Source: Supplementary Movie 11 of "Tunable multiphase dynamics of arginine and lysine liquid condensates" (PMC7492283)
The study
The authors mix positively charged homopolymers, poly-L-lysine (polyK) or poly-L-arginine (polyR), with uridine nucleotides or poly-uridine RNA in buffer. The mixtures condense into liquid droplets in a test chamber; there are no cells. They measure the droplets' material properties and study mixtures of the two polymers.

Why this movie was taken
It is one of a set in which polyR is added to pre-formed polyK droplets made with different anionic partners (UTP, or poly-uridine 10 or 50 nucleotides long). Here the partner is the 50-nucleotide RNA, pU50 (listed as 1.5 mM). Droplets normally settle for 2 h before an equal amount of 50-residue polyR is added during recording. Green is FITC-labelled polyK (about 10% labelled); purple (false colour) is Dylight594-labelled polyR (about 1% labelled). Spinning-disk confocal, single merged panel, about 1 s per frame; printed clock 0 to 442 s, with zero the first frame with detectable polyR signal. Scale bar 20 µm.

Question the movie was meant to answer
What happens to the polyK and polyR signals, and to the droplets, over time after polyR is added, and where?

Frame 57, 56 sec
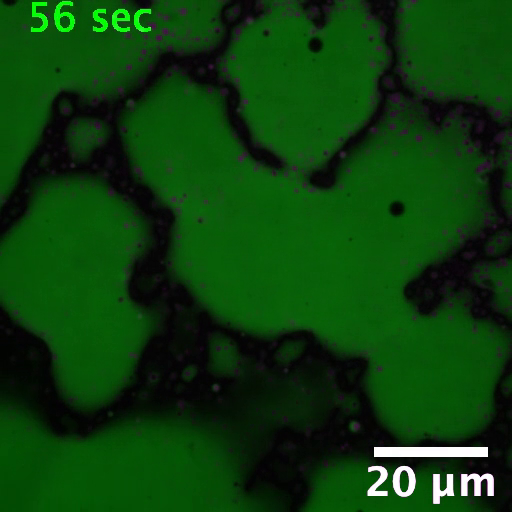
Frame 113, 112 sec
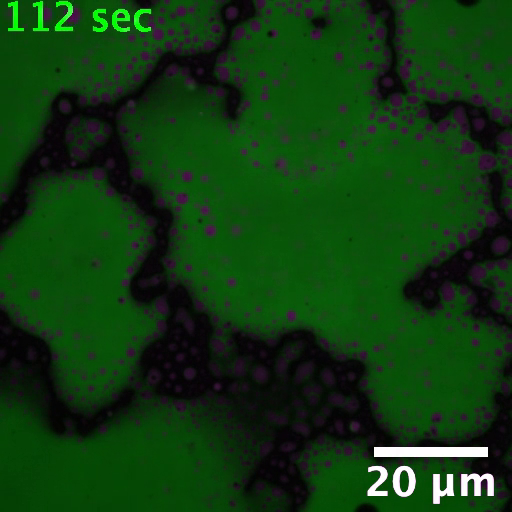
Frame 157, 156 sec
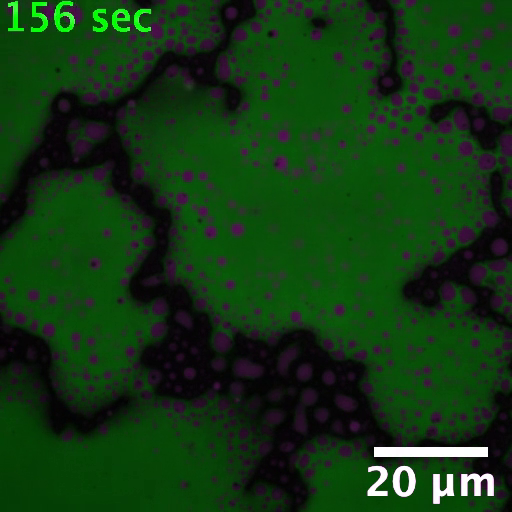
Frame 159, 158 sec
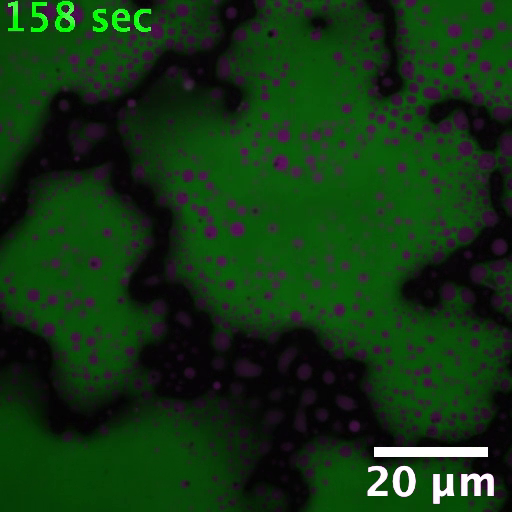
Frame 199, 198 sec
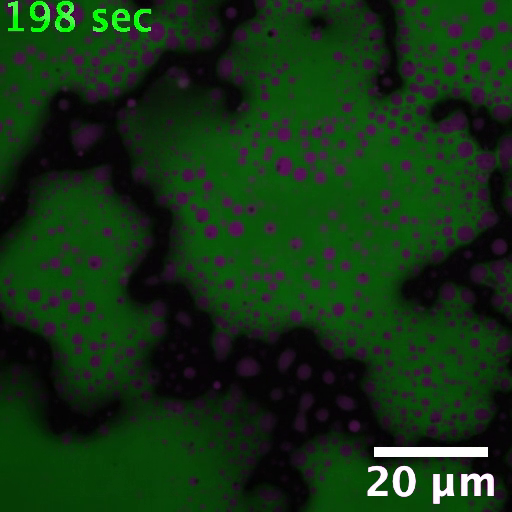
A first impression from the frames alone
Merger seams become the places where the largest interior polyR domains form. Frames: the first large polyR domains deep in the central body do not scatter evenly. They lie in two short strings, one running inward from the notch where the upper-left body fused, the other along the closed gap with the upper body. Both strings keep their place after the polyK liquid has become continuous. The domain that later fuses to about 4 µm starts on the second string. Inference: each merger internalises two polyR-decorated surfaces plus gap droplets, so coalescence carries the invading polymer inside faster than diffusion across the body would. The history of a merger would then stay written in the internal pattern of a liquid that has otherwise healed. The notes mention domains strung on one boundary but do not identify seams as the origin of the later coarse cluster.

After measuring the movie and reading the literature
Some merging droplets briefly trap invader between them
When droplets whose surfaces already carry an invading polymer merge, some of it can be caught along the closed gap, for a minute or two in a viscous mixture and about one second in a runny one, but these seams are not shown to be where the largest spots begin.

What does not hold comes first. The claim that merger seams are where the largest polyR domains form needs those domains to start at seams more often than others do. They do not: 3 of the 12 largest at f156 were first seen within 3 um of seam B or C, against 24 of 79 others. The largest final domain is a fusion of two. Its smaller parent comes from gap C; its larger parent appears at f59, out of focus, about 5 um inside the upper body, and drifts to the seam. Whether it began on the domed top surface needs z-stacks that do not exist here.

What is seen is narrower. The field has four merger seams. Two, B and C, hold several times more polyR than depth-matched random placements of the same lines (f100: 0.096 vs 0.012 and 0.083 vs 0.014; p=0.004 and 0.007). A, closed before polyR was there, and D, closed later, are null (p=0.37, 0.53). D means that closing late is not enough. Gap polyR just before closure ranks A 0, D 0.42, B 1.0, C 4.3 pixels per um2, which fits loading by surface polymer, but four seams give only an order. Spots on both rims of gap C before closure and an arc after it are visible directly.

The strings fade. B is lost by f198; C is still enriched at f278. The excess of large domains near seams is clear to f160 and not significant from f198, but focus jumps at f157-158 and f199-200 change the plane, so the later loss is partly optical.

The effect repeats once. In Movie 7 (3 mM UTP) a three-body merger shows a branched polyR line on the contact at f8 (mean 21.1 vs 14.0), gone by f9 (17.9 vs 19.9); the other three measurable mergers show no excess at closure. Movies 6, 8 and 9 show no seam in the frames sampled. In Movie 10 apparently isolated droplets grow a central domain, so merging is not needed there.

The paper reports polyR nucleation inside polyK and that fusing polyK droplets push polyR droplets together. Neither the text read nor Figs 5, 6 and Supplementary Fig. 7 describes seams. Enclosing surface material on coalescence is expected physics (inference); the seam string and its different lifetimes are what is left. That viscosity sets the lifetime, and that merging outruns diffusion, are untested.

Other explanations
1. Domains from the domed top or interior of the joining bodies flow or sink into the imaged plane at the neck. For: 4 of 12 tracked domains move in from the joining bodies, hazy at first; many C domains sharpen at the f157-158 focus jump. Against: in-focus rim spots at gap C before closure. 0.6 for the largest domain; 0.2 for the strings as a whole.
2. Uneven local polyR supply rather than merging. For: B and C have the highest gap load; D is low. Against: narrow enrichment beyond depth-matched placements. 0.15 alone.
3. Focus or depth selection. Against: B and C are significant at f76-127, before the jumps. 0.1 for the early strings; about 0.5 for their later loss.
4. Chance or hand placement: two loaded seams in one field; seam B was drawn partly off the gap. Re-cut seams kept higher red area for B and C than A (f100 0.095, 0.064 vs 0.024), without a placement null for the re-cut lines. 0.1.

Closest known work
PMC7492283 (opened): same system. Same: outer polyK fusion brings inner polyR domains together. Differs: that concerns pre-formed dual-phase droplets; polyR caught on a merger seam during invasion is not described. Left as new: the seam string itself (2 of 4 seams in Movie 11, 1 of 4 mergers in Movie 7) and its different lifetimes.
PMC12232295 (passages opened): UTP/polylysine/R10 coacervates with interfacial proteins; inner phase exits and links shells, same-type droplets fuse; no seam pattern in the passages read.
Not opened, search listing only: PMC8514506 (shear relaxation in condensate fusion), PMC11788481 (simulated kinetic arrest in coalescence), PMC6005886 (coalescing Pickering emulsions make compound droplets). Five searches (24-27, 38) listed no paper on seam loading; this is a limited search.

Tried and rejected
My earlier statement that no other movie had a usable seam was wrong: frame-by-frame viewing found one in Movie 7, and Movie 8 had been opened but not viewed (both corrected). The 'closed before versus after polyR arrival' switch is withdrawn, because D closed late and is null. Half-maximum sizing was blur-inflated. Seam B hand line was partly off the gap and re-cut. A second ~4 um domain at f240 was a segmentation error. Seam D is out of plane at f240-278. Displacement fields had too few tracks (3-21) to measure merger flow. One of five Movie 7 mergers (192,264) had no measurable seam pixels. A check printed nothing.

